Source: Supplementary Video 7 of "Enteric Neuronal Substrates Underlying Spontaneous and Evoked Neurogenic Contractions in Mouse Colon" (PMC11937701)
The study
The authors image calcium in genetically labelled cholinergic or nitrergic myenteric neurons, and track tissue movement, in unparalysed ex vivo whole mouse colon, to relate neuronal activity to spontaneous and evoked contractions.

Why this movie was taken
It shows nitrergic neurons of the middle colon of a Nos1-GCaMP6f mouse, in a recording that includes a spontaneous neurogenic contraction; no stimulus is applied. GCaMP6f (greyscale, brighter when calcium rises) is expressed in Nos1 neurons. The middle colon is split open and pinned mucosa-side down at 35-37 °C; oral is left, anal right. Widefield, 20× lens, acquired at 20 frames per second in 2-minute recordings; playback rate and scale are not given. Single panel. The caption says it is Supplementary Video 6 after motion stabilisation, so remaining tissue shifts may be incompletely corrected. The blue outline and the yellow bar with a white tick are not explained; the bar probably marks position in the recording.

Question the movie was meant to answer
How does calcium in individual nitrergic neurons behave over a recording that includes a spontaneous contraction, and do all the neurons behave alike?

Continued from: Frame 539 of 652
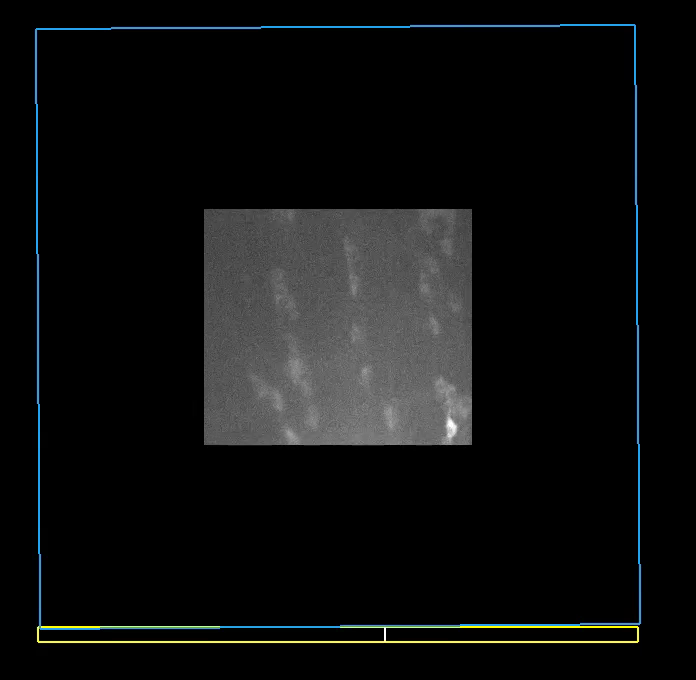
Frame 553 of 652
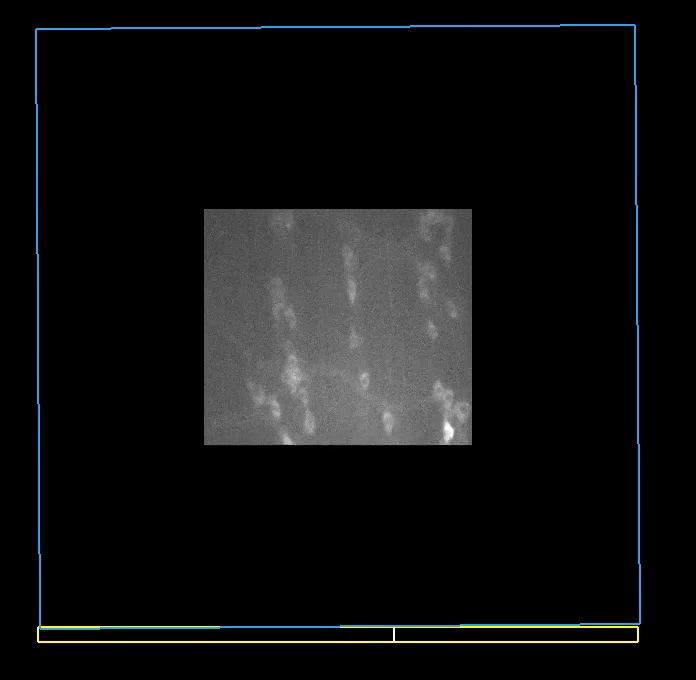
The oral cluster fires another brief local burst while the wall keeps moving, and the lowest anal neuron keeps firing by itself. The plexus first blurs further, yet the cells just above the round oral neuron brighten to a peak near frame 543, so defocus cannot explain their rise. They then settle to a moderate level as focus returns, while the anal neuron stays intense throughout. The oral burst therefore did not need a matching change in that anal cell, again favouring local input.

The middle-row neurons draw together along the circumference by a few percent, with little change between rows. In the unstabilised recording the plexus continues around the circumference by about three quarters of a row spacing. Circular shortening as the wall travels fits both, though tilt could mimic the closer spacing. Because the burst overlaps this movement, stretch is again a possible trigger, as is shared synaptic input.

The interganglionic strand reappears faintly toward the middle row, and a lower middle-row neuron shows a clear ring around its nucleus. Both sharpen with focus, so neither establishes new firing.

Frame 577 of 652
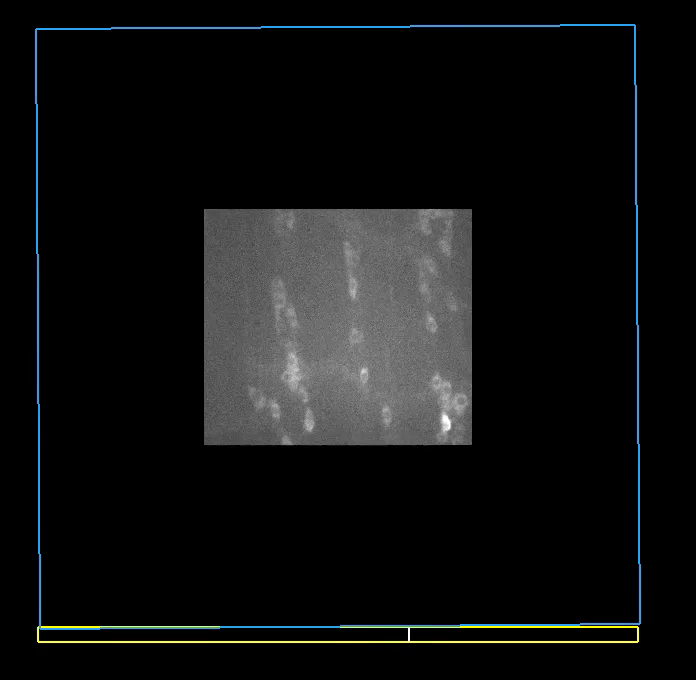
The lower oral cluster is firing in repeated short bursts, while the lowest anal neuron keeps a high calcium level of its own. Cells around the round oral neuron and the neuron near the lower end of the oral row, silent since before the main movement, brighten together near frame 555, fall back, then flare again near 571. The small cell just below the cluster joins, most clearly in the second burst. This repeated partnership suggests shared, intermittent synaptic input is returning, although coupling within the local circuit could contribute. The interval of about sixteen frames is a little shorter than between the earlier volleys, and far fewer neurons take part. The field sharpens a little at each peak, but the anal somata do not brighten with it, so focus cannot account for the bursts.

The interganglionic strand is clearest at the bursts, which could mean active nitrergic axons, though sharper focus may contribute.

In the unstabilised recording the whole plexus moves steadily around the circumference by about three quarters of a row spacing, without an obvious step at either burst and without further tightening of the middle row. That weakens stretch as the trigger for each burst, though continuous movement could set the background excitability.

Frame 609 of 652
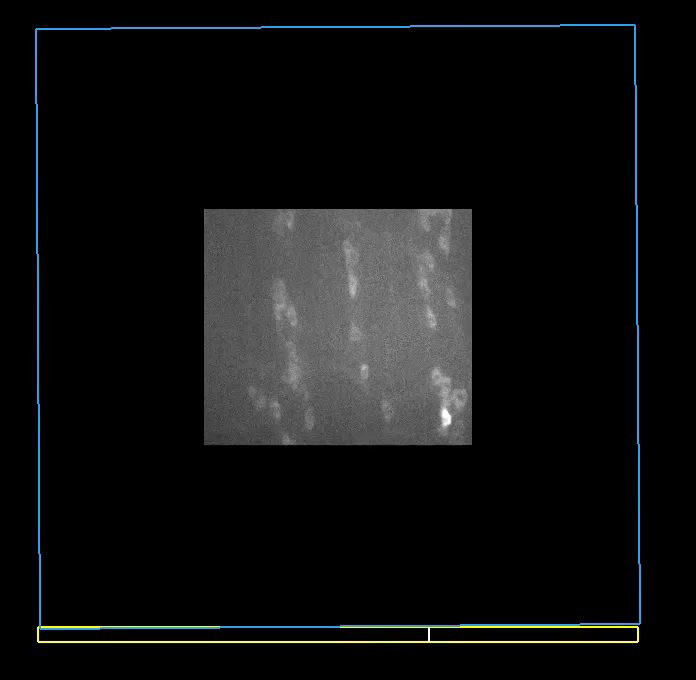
The bursting in the lower oral cluster is now running down, and its member neurons no longer fire equally in step. After the last burst fades, the neuron near the lower end of the oral row brightens strongly near frame 587 while the cells around the round neuron rise only slightly. About ten frames later those cells flare again, mainly at and just above the round neuron, while their former partner rises only modestly. By the end both are dim. This weakens my fixed-partnership reading: these neurons probably share some intermittent input, but each also has its own drive or excitability.

The lowest anal neuron stays intense throughout, so its sustained calcium does not depend on the oral bursts. The upper middle-row neurons also hold a steady level.

In the unstabilised recording the plexus continues around the circumference by about half a row spacing, and the middle-row neurons end a few percent closer together, with no step at either flare. Circular muscle may be holding or slowly raising tone. This travel carries the oral row's lower end away from the best-lit part of the view, so its final dimming may be exaggerated.

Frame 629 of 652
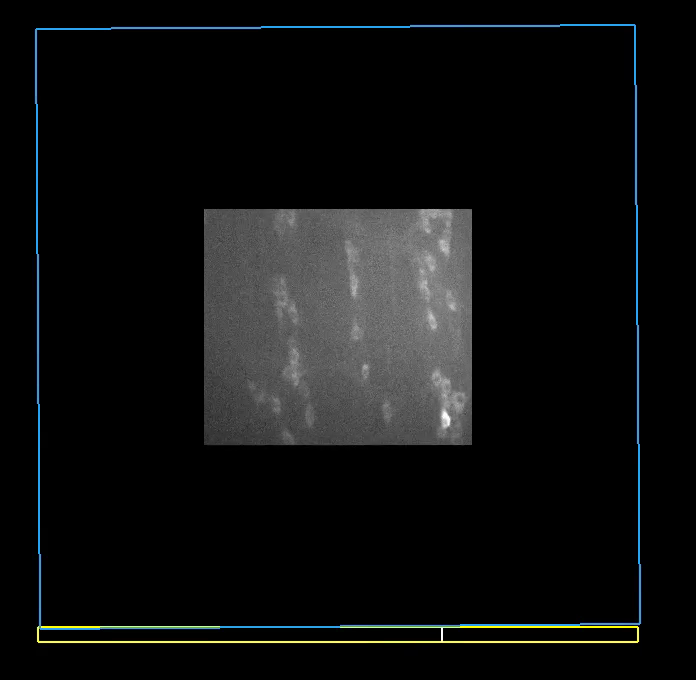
Two neighbouring parts of the lower oral group now fire one after the other, further evidence that they are driven partly separately. The neuron near the lower end of the oral row brightens briefly near frame 613 and fades while the cells around the round neuron stay moderate. About twelve frames later those cells flare, with the end neuron rising very little, and they are already easing by the close. The previous interval showed the same order, but two repeats cannot show that one drives the other; overlapping, intermittent synaptic inputs are equally plausible.

The lowest anal neuron stays intense throughout, and the upper middle-row neurons change little, so these bursts remain local.

The rows hardly move relative to one another. In the unstabilised recording, though, the plexus is still sliding, about half a row spacing orally and a quarter around the circumference. The wall has therefore not come to rest, but it moves smoothly, without a step at either flare, so an abrupt stretch is an unlikely trigger. The middle-row neurons keep their tightened spacing, which could mean circular muscle is holding tone. Local bursting has partly returned, but the wide volleys that preceded the main movement have not.

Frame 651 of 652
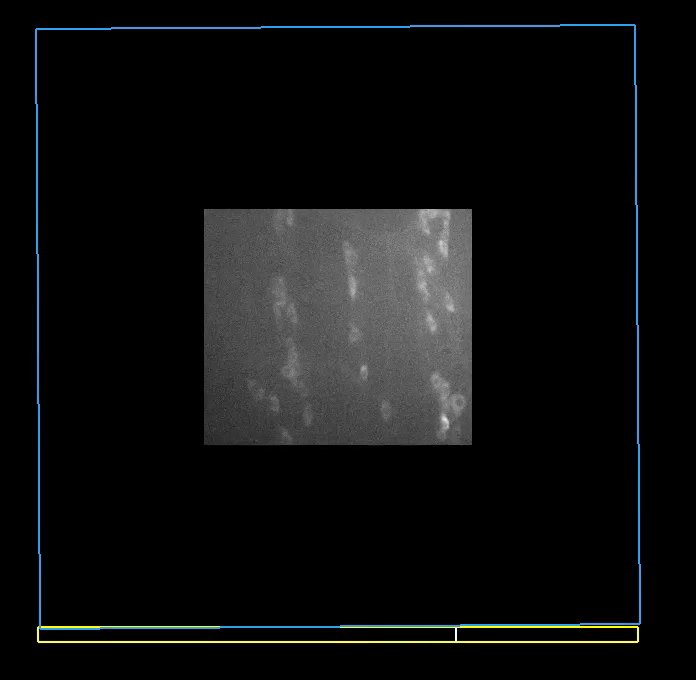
The oral nitrergic neurons fire together once more, then quieten, while the persistently active anal cell finally begins to weaken. The cells around the round oral neuron first ease to a low level. Near frame 641 they brighten at the same time as the neuron near the lower end of their row and the small lower middle-row neuron, which had been silent since before the main movement, and soon all fade. This undercuts the one-after-the-other order I noted earlier: these cells probably share an intermittent input that recruits them in changing combinations. The interganglionic strand shows faintly with the burst, but slightly sharper focus may contribute to both.

The lowest anal neuron dims partway through and only partly recovers. The plexus is sliding away from the best-lit part of the view, which lowers signal there, but the cell also falls relative to its surroundings, so its firing is probably declining.

The rows keep their tightened spacing, and the unstabilised plexus drifts by only about a third of a row spacing. Across the movie the nitrergic neurons never act as one unit: before the main contraction many fire in shared volleys, during it many of those fall silent while others switch on, and afterwards only a few have resumed bursting.

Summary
Nos1 neurons probably supply inhibitory and descending output, releasing nitric oxide when firing raises calcium. There is no clock and the playback rate is unknown, so times are frame numbers. Stabilisation hides the wall's travel, which I take from the unstabilised version.

From about 83 to 301 many neurons in different rows fire in loosely shared volleys, strongest at 195–285, when five to nine of fifteen followed start together about every ten to twenty frames. The wall creeps analward, then accelerates from about 265, reaching two and a half row spacings near 331. It is pulled back orally and around the circumference by about 380. Some neurons switch on from 317 to 351, while many volley members are silent once focus returns. The activated cells wind down by 441–501 as the wall swings around the circumference again. Local oral bursts resume by about 529, and circumferential spacing tightens.

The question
The neurons do not behave alike. Of eighteen followed, about half switch on around the contraction: the round lower oral neuron and cells near it, the uppermost and small round middle-row neurons, two upper anal neurons and the large ringed anal neuron. Eight that were active before stay at a low level through 335–441, in focus, apart from one transient in the outermost oral neuron. They include the lower-end oral neuron, the upper oral cluster, three middle-row neurons and the mid-row anal neuron. One, the lowest anal neuron, is bright before and during. So shared firing rises before the contraction, part of the network then stops and another part starts. Earlier nNOS recordings also found both responses at motor-complex onset, attributed to inhibitory motor neurons and interneurons (PMC4639702).

Cause is answered only partly. Anal movement precedes the sustained rises, some silencing precedes the blur, and defocus hides other cells between 300 and 330. Nothing here shows whether loss of nitrergic firing drove the contraction, or which muscle layer moved.

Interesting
First, shared volleys precede the contraction and mostly cease during it. Pulsed inhibition followed by its withdrawal could let the muscle contract. I am confident of the pattern, not the cause. Nicotinic block and simultaneous muscle imaging would test it; silencing only the volley cells would test whether they restrain contraction.

Second, the lowest anal neuron is bright through most of the recording, dimming at about 445–510 and again near 651; focus and lighting contribute. It may be tonically active. The nearby ringed anal neuron is dim, then bright to about 480, then dim again, so similar neighbours have opposite roles. Confidence is moderate. Blocking synaptic transmission, then sodium channels, would separate synaptic drive from intrinsic firing.

Third, middle-row neurons are about 14% closer along the circumference at 553 and 17% at 651 than at the start, tightening mostly after the main contraction, between about 510 and 550. In the unstabilised recording, which runs longer, this partly recovers. Circular muscle may hold raised tone while few volley cells have resumed; tilt could contribute. Confidence is moderate. Muscle force with and without nNOS block would test it.

